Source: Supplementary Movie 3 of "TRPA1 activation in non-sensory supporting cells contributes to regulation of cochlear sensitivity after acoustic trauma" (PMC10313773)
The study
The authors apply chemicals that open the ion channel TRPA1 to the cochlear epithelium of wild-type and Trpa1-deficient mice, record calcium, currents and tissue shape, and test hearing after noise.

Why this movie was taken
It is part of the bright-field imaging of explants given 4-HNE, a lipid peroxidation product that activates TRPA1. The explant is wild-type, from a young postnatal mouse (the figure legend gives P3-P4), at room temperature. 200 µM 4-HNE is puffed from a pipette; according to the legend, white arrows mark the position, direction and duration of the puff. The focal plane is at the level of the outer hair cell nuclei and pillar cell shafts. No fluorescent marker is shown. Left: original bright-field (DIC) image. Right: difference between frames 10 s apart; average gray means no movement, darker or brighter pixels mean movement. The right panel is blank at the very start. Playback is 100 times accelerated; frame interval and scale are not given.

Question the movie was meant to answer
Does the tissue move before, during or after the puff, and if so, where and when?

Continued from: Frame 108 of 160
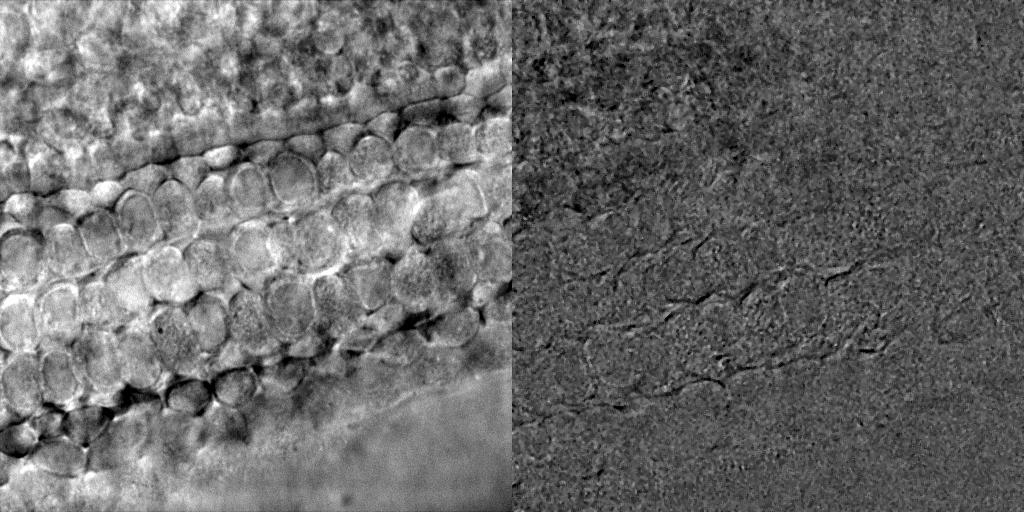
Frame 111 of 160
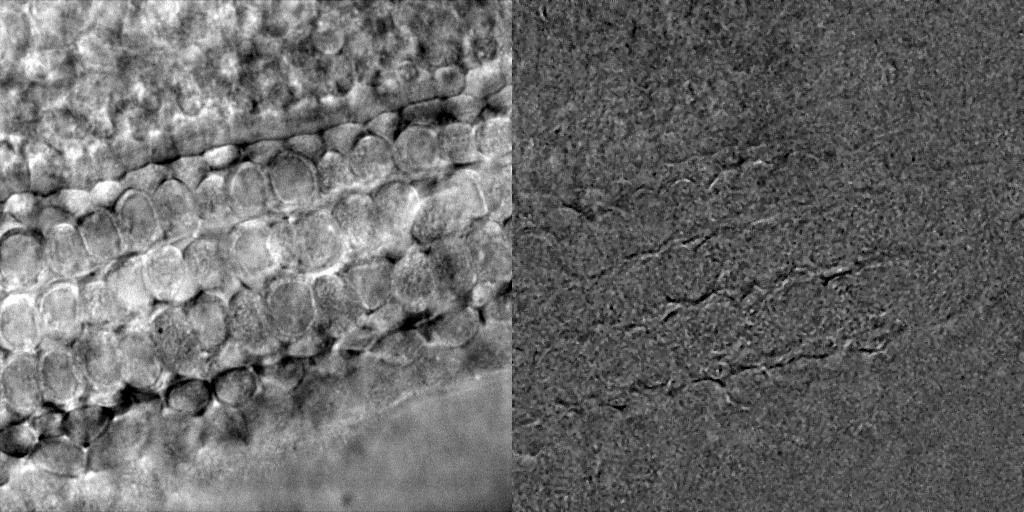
Kölliker's organ darkening travels on while the pillar cells and first-row outer hair cells speed up. The patch is still strong at frame 109, breaks up at 110 and is fading by 111, having moved along the organ. Over the same frames, crescents spread along the medial faces of first-row cells and the adjoining pillar cell borders. This lag resembles the first episode. Here, however, Kölliker's organ cells nearest the pillar file move laterally while the first row moves medially, so the two sides converge. Shrinkage at Kölliker's organ's lateral edge could do that, as could contraction of pillar cells between them reached by a calcium signal.

The outer rows and Hensen's cell border also shift medially, now about twice as fast as before the episode and slightly ahead of the first row. Slow shape change in Deiters' cells, boosted by a spreading signal, fits this better than tugging from the medial side, and passive relaxation should not speed up this way. The movement is slower toward one end of the rows, where cell borders are still well resolved, which argues against uniform drift. Cells keep their neighbours.

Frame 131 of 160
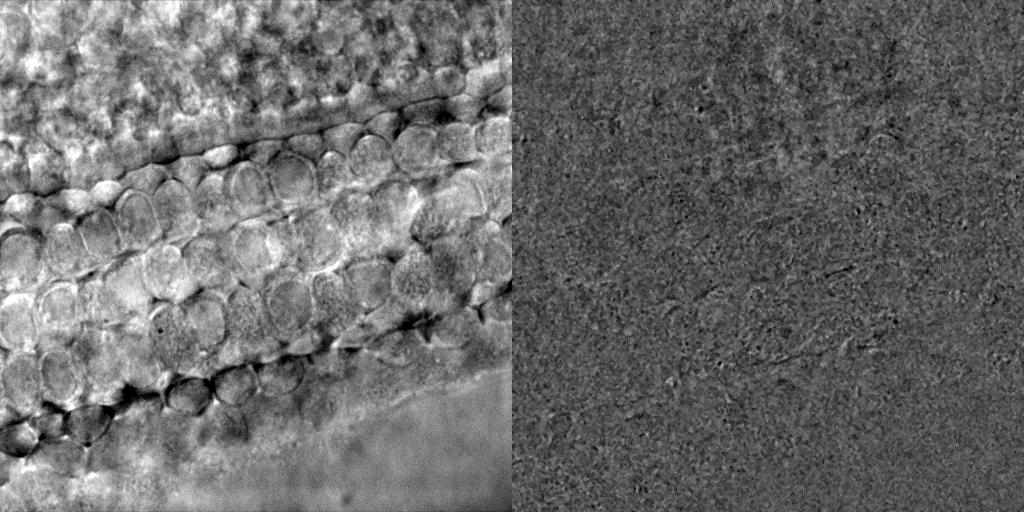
The medial movement of the outer hair cell and Deiters' cell rows and the Hensen's cell border persists briefly, then slows to a weak creep. Its edges are still strong at frame 114, thinner at 118 and only fragments by 124. At 113 to 116 Kölliker's organ darkens again, over the stretch the fourth episode had reached, so that episode has a late second part. The end of the rows that lagged at 111 speeds up over the same frames, while the rest slows soon after. Such spread along the organ fits a travelling signal or pull better than uniform sheet drift.

The pillar cells and first-row outer hair cells come nearly to rest by about 120, after this second darkening fades. The outer rows do not stop. Their edges return weakly at 128 and are faint at 131, still creeping medially without recoil, and the second row has now passed its position before the puff by about 7 percent of a hair cell's width. This overshoot is more than elastic return. A lasting shape change in Deiters' or pillar cells after TRPA1 opening could leave it, but so could passive relaxation. Kölliker's organ looks mottled at 131, too weakly to call a fifth episode.

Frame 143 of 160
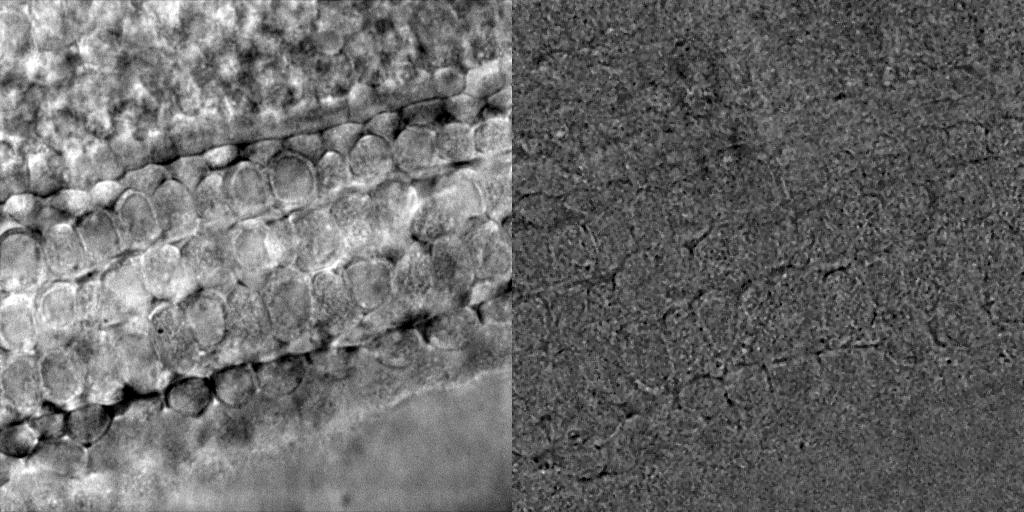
The outer hair cell and Deiters' cell rows keep creeping medially at a low, almost steady rate, while Kölliker's organ and the pillar cell file begin to move the other way. Faint edges persist along the outer rows and the Hensen's cell border through frame 139, with no real change in speed. From 141 Kölliker's organ and then the pillar cells shift laterally, so that by 143 thin, mostly dark outlines also mark the pillar file and junctions between the first two rows.

Kölliker's organ stays diffusely mottled through about 137, quiets, then shows a small dark patch close to the pillar cells at 143. The lateral shift is similar along the whole visible strip and begins before that patch, so the patch is unlikely to drive it. Kölliker's organ and pillar cells had been displaced medially since the puff, so this is probably slow relaxation toward their earlier position.

The medial and outer rows now converge on the region between pillar cells and first-row outer hair cells. Opposite movements argue against the whole sheet drifting, though slow focus change across tilted cells could contribute. The steady outer creep fits either a lasting shape change in Deiters' or pillar cells or passive relaxation. Cells keep their neighbours.

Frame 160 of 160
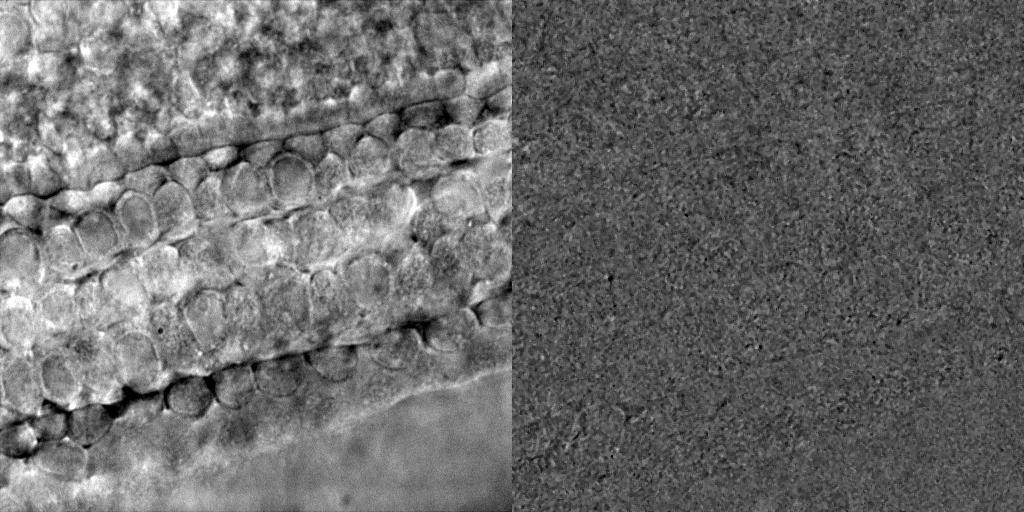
The medial side of the epithelium makes one last slow shift, then comes nearly to rest. The small dark patch beside the pillar cells weakens by frame 146 and is gone by 149, so it never became a full fifth episode. Kölliker's organ and the pillar cell file move laterally, most clearly around 150, while first-row outer hair cells hardly move across the rows and the outer rows creep only slightly. Edges sharpen through 151 across all these cells, with a faint line along the free edge, thin through 157 and are almost absent at 160.

Because the rows move by different amounts and in part oppositely, the sheet is not simply being carried, though focus change may add outlines. By 160 Kölliker's organ and the Hensen's cell border are close to where they were before the puff. Pillar cells have recovered about half their medial shift, but outer hair cell rows remain displaced medially by about 6 or 7 percent of a cell width. The pillar region is therefore slightly narrowed, as lasting contraction of pillar or Deiters' cells could do.

That timing is compatible with TRPA1-driven supporting cell shape change, but only vehicle puffs and Trpa1-deficient explants could separate it from flow, relaxation and spontaneous activity.

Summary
In the neonatal cochlea, supporting cells hold the outer hair cells in place, so a change in their shape can shift the whole sheet. 4-HNE is expected to open TRPA1 and let calcium in. The 10 s comparison spans four frames, so one frame is about 2.5 s.

Before the puff the epithelium was quiet apart from slight sways around frames 8 and 25. During the puff (frames 31 to 70, about 100 s), the outer hair cell rows and Hensen's cell border crept laterally, toward the pipette and against the direction of the puff, while Kölliker's organ crept medially. This splaying began within a frame or two and reversed as soon as the puff ended.

Kölliker's organ had brief episodes at about 41-46 and 49-56, and again at 79-85 and 106-116, with a weak one at 143-149. Pillar cells and outer hair cell rows shifted medially with or just after the main ones. After the puff the rows moved medially, fastest around 84 and 109-114, and passed their starting positions. At 160 they remained about 6 or 7 percent of a cell width medial to them, while Kölliker's organ and the Hensen's cell border were nearly back.

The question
The movie answers where and when the tissue moved fairly clearly, but only partly answers why. Before the puff, movement was slight and shared by much of the sheet (6-9, 21-28). During it, movement was strongest at the Hensen's cell border facing the pipette (32-70), with separate episodes in Kölliker's organ. Afterwards it was most widespread, with pillar cells and all outer hair cell rows moving medially (79-91, 107-118), then slow outer creep, and a late lateral return of Kölliker's organ and pillar cells (141-157) before near stillness at 160.

The splaying during the puff follows its timing so tightly that pressure from the flow is a likely contributor, although a direct push would have moved the cells the other way. The later medial shift is a better candidate for supporting cell contraction, because it accelerated after the flow had stopped and did not return. One explant without a vehicle puff or Trpa1-deficient comparison cannot separate TRPA1 action from relaxation, focus change or spontaneous activity, and bright-field images cannot show which cells generate force.

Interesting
First, Kölliker's organ changed repeatedly, at different sites, and the fourth episode travelled along it. Spontaneous volume waves do this in other neonatal cochleae, about once a minute (PMC8871368). The same study's Supplementary Movie 4 shows a similar episode with pillar cell movement before its puff, while Supplementary Movie 2 shows a large calcium wave in Kölliker's organ during a third 4-HNE puff but not the first two. I am confident of the episodes, not of their cause here. Longer baselines, vehicle puffs, and purinergic or TMEM16A blockers would test it.

Second, outer hair cell rows overshot their starting place while tissue on both sides nearly returned, narrowing the pillar region. Lasting contraction of pillar or Deiters' cells would fit. Confidence is moderate, because focus also changed. Volume imaging of membrane-labelled cells, with vehicle puffs and Trpa1-deficient tissue, would distinguish this from relaxation.

Third, in the first episode the pillar cells and first row lagged Kölliker's organ (43-48), as a passive pull predicts. In the fourth, outer rows responded more strongly and slightly earlier than the first row, which suggests a spreading signal instead. Calcium imaging with simultaneous displacement tracking could tell them apart.

